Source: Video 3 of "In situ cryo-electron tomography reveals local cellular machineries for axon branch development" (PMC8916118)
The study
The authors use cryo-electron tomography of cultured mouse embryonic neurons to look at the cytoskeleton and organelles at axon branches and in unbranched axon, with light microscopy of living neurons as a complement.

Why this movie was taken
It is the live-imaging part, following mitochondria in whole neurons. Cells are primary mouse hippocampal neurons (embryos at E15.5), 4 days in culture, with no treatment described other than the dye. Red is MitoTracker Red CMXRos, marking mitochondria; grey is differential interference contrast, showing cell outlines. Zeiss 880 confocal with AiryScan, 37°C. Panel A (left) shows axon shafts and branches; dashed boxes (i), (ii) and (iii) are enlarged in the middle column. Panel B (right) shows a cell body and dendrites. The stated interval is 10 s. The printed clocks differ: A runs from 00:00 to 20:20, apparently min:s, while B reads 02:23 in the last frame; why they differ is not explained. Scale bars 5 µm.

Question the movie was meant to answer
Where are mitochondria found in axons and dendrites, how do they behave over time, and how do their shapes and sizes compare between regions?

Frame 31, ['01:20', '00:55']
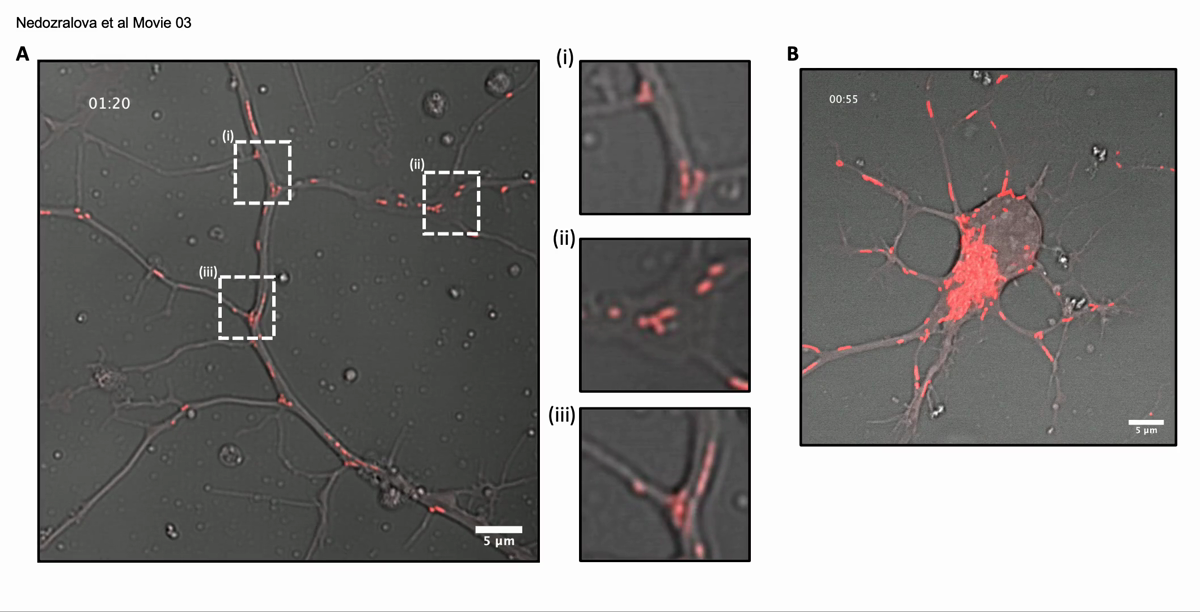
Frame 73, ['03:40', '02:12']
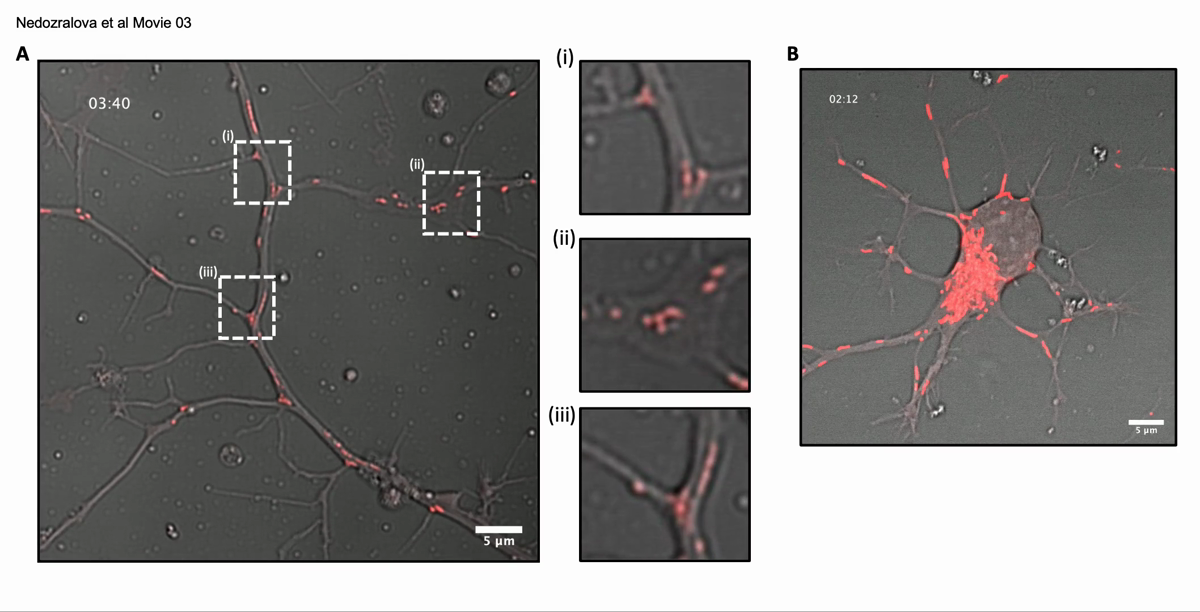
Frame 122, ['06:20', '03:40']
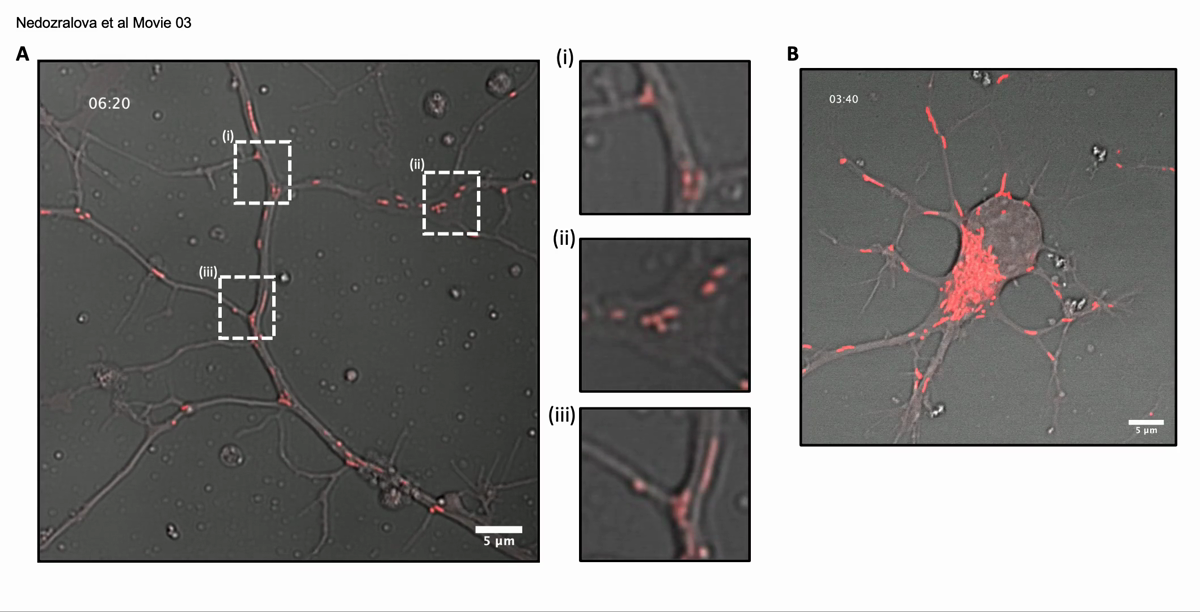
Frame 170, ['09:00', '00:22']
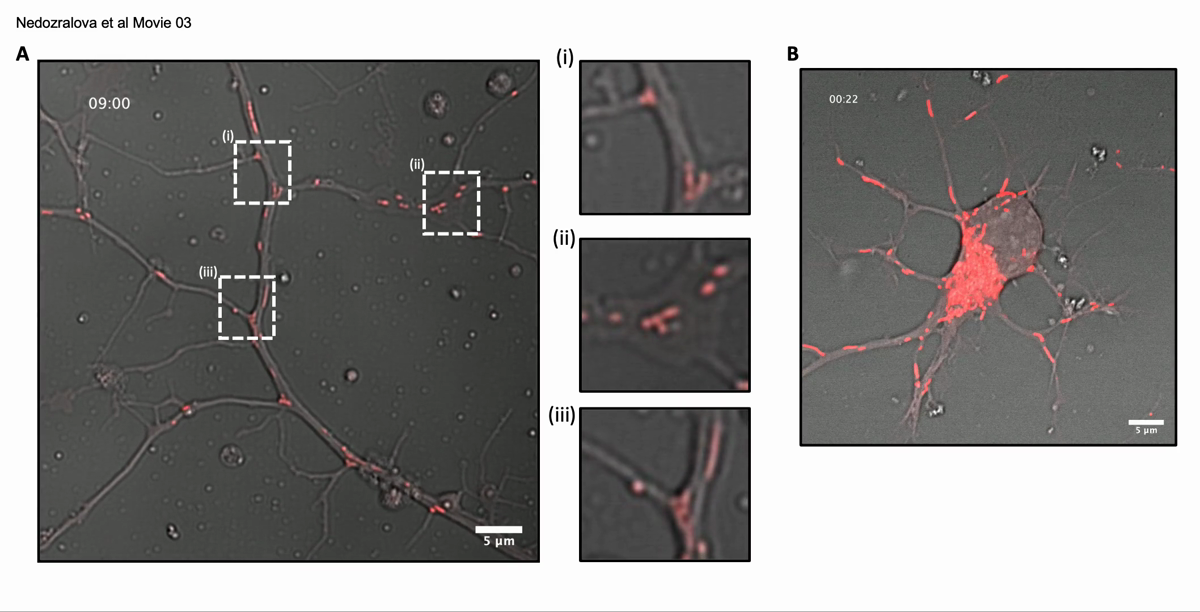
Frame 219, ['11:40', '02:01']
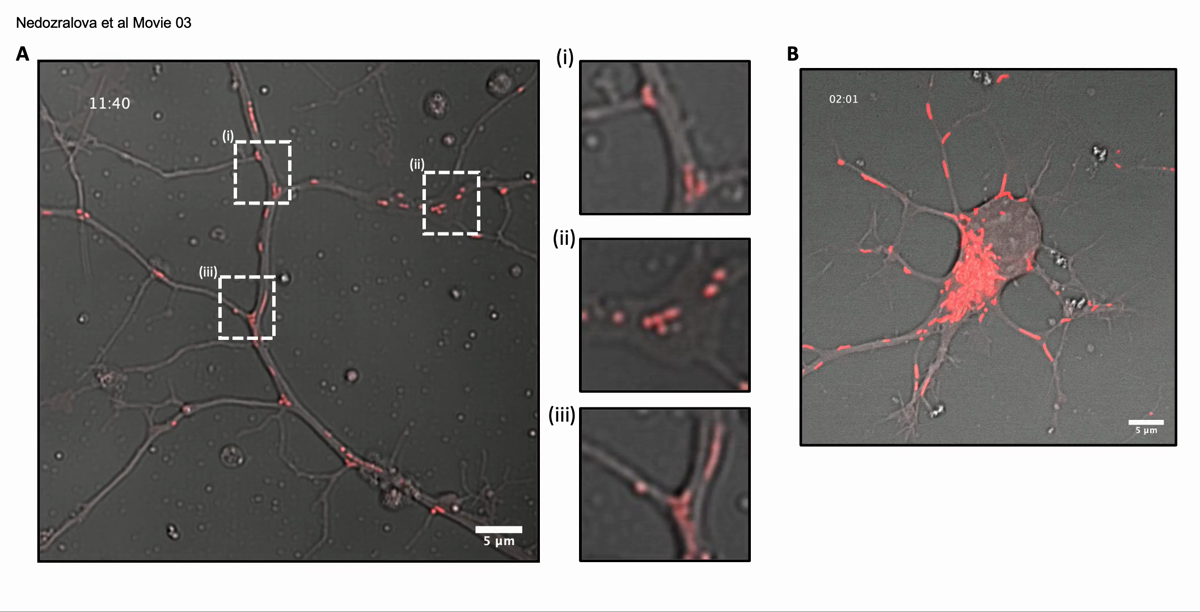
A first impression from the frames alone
Held mitochondria part and close again as unlabelled cargo passes through a branch point. Seen: refractile bodies without MitoTracker cross (ii) from about 06:50 to 08:00. The fork separates into two pieces around 07:20-07:40 and returns to nearly the same shape by about 08:20, while the rods beyond it stay. Inference: the mitochondria are held by compliant tethers and yield to large cargo in a narrow neurite, so the branch point would act as an elastic gate that keeps its contents while traffic passes. Established: axons can widen for large cargo, and stationary mitochondria can slow passing organelles. Recoil of a whole mitochondrial cluster at a branch point is not something the background leads one to expect. It is a single event, and coincidence with spontaneous jostling remains possible.

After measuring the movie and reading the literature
Passing body splits parked mitochondria; they close again
At one axon branch, an unstained body wedged for about half a minute into a group of parked mitochondria, the group opened around it and then closed back to its old shape, but this was seen once, and a bigger body later left the group rearranged.

Axons are narrow and must move large vesicles past mitochondria that stay put, especially at branch points, where mitochondria gather. Branch (ii) shows one such encounter.

What counts against a general claim comes first. It is one splitting event, in 1 of at least 4 body encounters with this cluster, in one neuron. The paper's other movies are static tomograms and cannot test it. The cluster also bends and returns with no clear body on it, for example at f26. A strict detector found no significant link between bodies and shape change overall (p = 0.14), although it misses bodies that touch mitochondria. Recoil, tethers and body identity cannot be tested here.

What is seen is nonetheless clear. A forked group of three or four touching mitochondria is stable when a dark body without MitoTracker signal arrives. It waits about 40 s at the tip of the upper rod, then appears about 0.9 um away in the notch. For three successive images (f141-147) the fork is two pieces: linking signal falls from 0.65-0.86 to 0.18-0.28 of peak, and the lower-left lobe swings about 0.13 um away. When the body leaves, the fork closes; its shape correlates 0.990 with its earlier self, as well as undisturbed stretches match each other (0.982-0.992). Fluorescence is conserved, drift is negligible, and panel A shows the same split. None of 76 body-free time points shows such a split. At f153 the next mitochondrion to the left is displaced about 0.36 um beside a body and is back within one or two images.

So contact with the body is the best explanation of this split (about 70%). That elastic tethers pulled the mitochondria back is possible but untested (about 20%): images come every 10 s, and the cluster returns to its shape after body-free bends too. The 'elastic gate' is not supported. From f256 a larger body parks against the fork and later slides beneath it; the fork begins to change while the body is parked and ends rearranged (0.831).

The source paper does not describe this. It measures mitochondria on first frames and says only that the inset shows their dynamic nature. The nearest paper opened, a review of crowding (PMC6823667), has parked organelles impeding cargo; what is left as new is the parked mitochondria yielding and closing again, once. The deciding test is imaging at 1-2 frames per second with a vesicle marker, many passages, and tethers removed.

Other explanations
1. Coincidence with spontaneous jostling (~15%). For: body-free excursions at f14, f26 and f111; return after body-free bends; strict-detector association p = 0.14. Against: no body-free time point splits the cluster (0.57 minimum against 0.18-0.28), and the body sits in the gap in all three split images.

2. Masking by a refractile body above the neurite (~8%). For: dark in DIC; no z-stack. Against: fluorescence is conserved and the lower lobe moves and rotates.

3. The body is bound to the mitochondria and drags them (~15%, overlapping with contact). For: it lingered ~40 s at the tip; late endosomes are reported to pause on axonal mitochondria (PMC6333918).

4. Fission then fusion (~5%). Nothing shows the fork was one continuous organelle; it looks like 3-4 touching beads.

5. Drift, splice or compression artefact (<2%). Registration is stable and panel A shows the same split.

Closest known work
Nearest opened: PMC6823667 (passages), review of axonal crowding. Same: stationary organelles and mitochondria impede moving cargo (it cites Che 2016 and Sood 2018, not opened). Left as new: the parked mitochondria themselves being moved aside and closing again.

PMC13131547 (passages), 2026 agent-based model of soft mitochondria colliding in a deformable axon. Differs: simulation of mitochondrion-mitochondrion jams.

PMC6333918 (passages), late endosomes pause on axonal mitochondria. Differs: no displacement in the passages returned.

PMC7105375 (passages), actomyosin and axon diameter, discussing widening on cargo trafficking and return. Differs: the axon's membrane skeleton, not mitochondria.

Abstract only: PMC4674899 (artificial elastic tether on endosomes), PMC4930613 (syntaphilin anchoring).

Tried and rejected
Masking, drift and splice: rejected as main causes. First body-shape association (p = 0.008, 48 body frames): not relied on, because mitochondrial movement itself changes DIC and sets off the score (f14, f26). Stricter detector (27 body frames): p = 0.14, not significant; it also misses visible bodies touching the mitochondria (f129, 135, 138, 144, 153, 177-180), so it is underpowered as well as negative. Template matching of inset to panel A gave inconsistent lags; lag taken from piece counts. Distant rods: weak correlations with bodies (rho about 0.3), and their largest shifts mostly lacked strong bodies, so they add no repeats. Ten searches found no report of parked mitochondria parting and returning around cargo: a limited search.

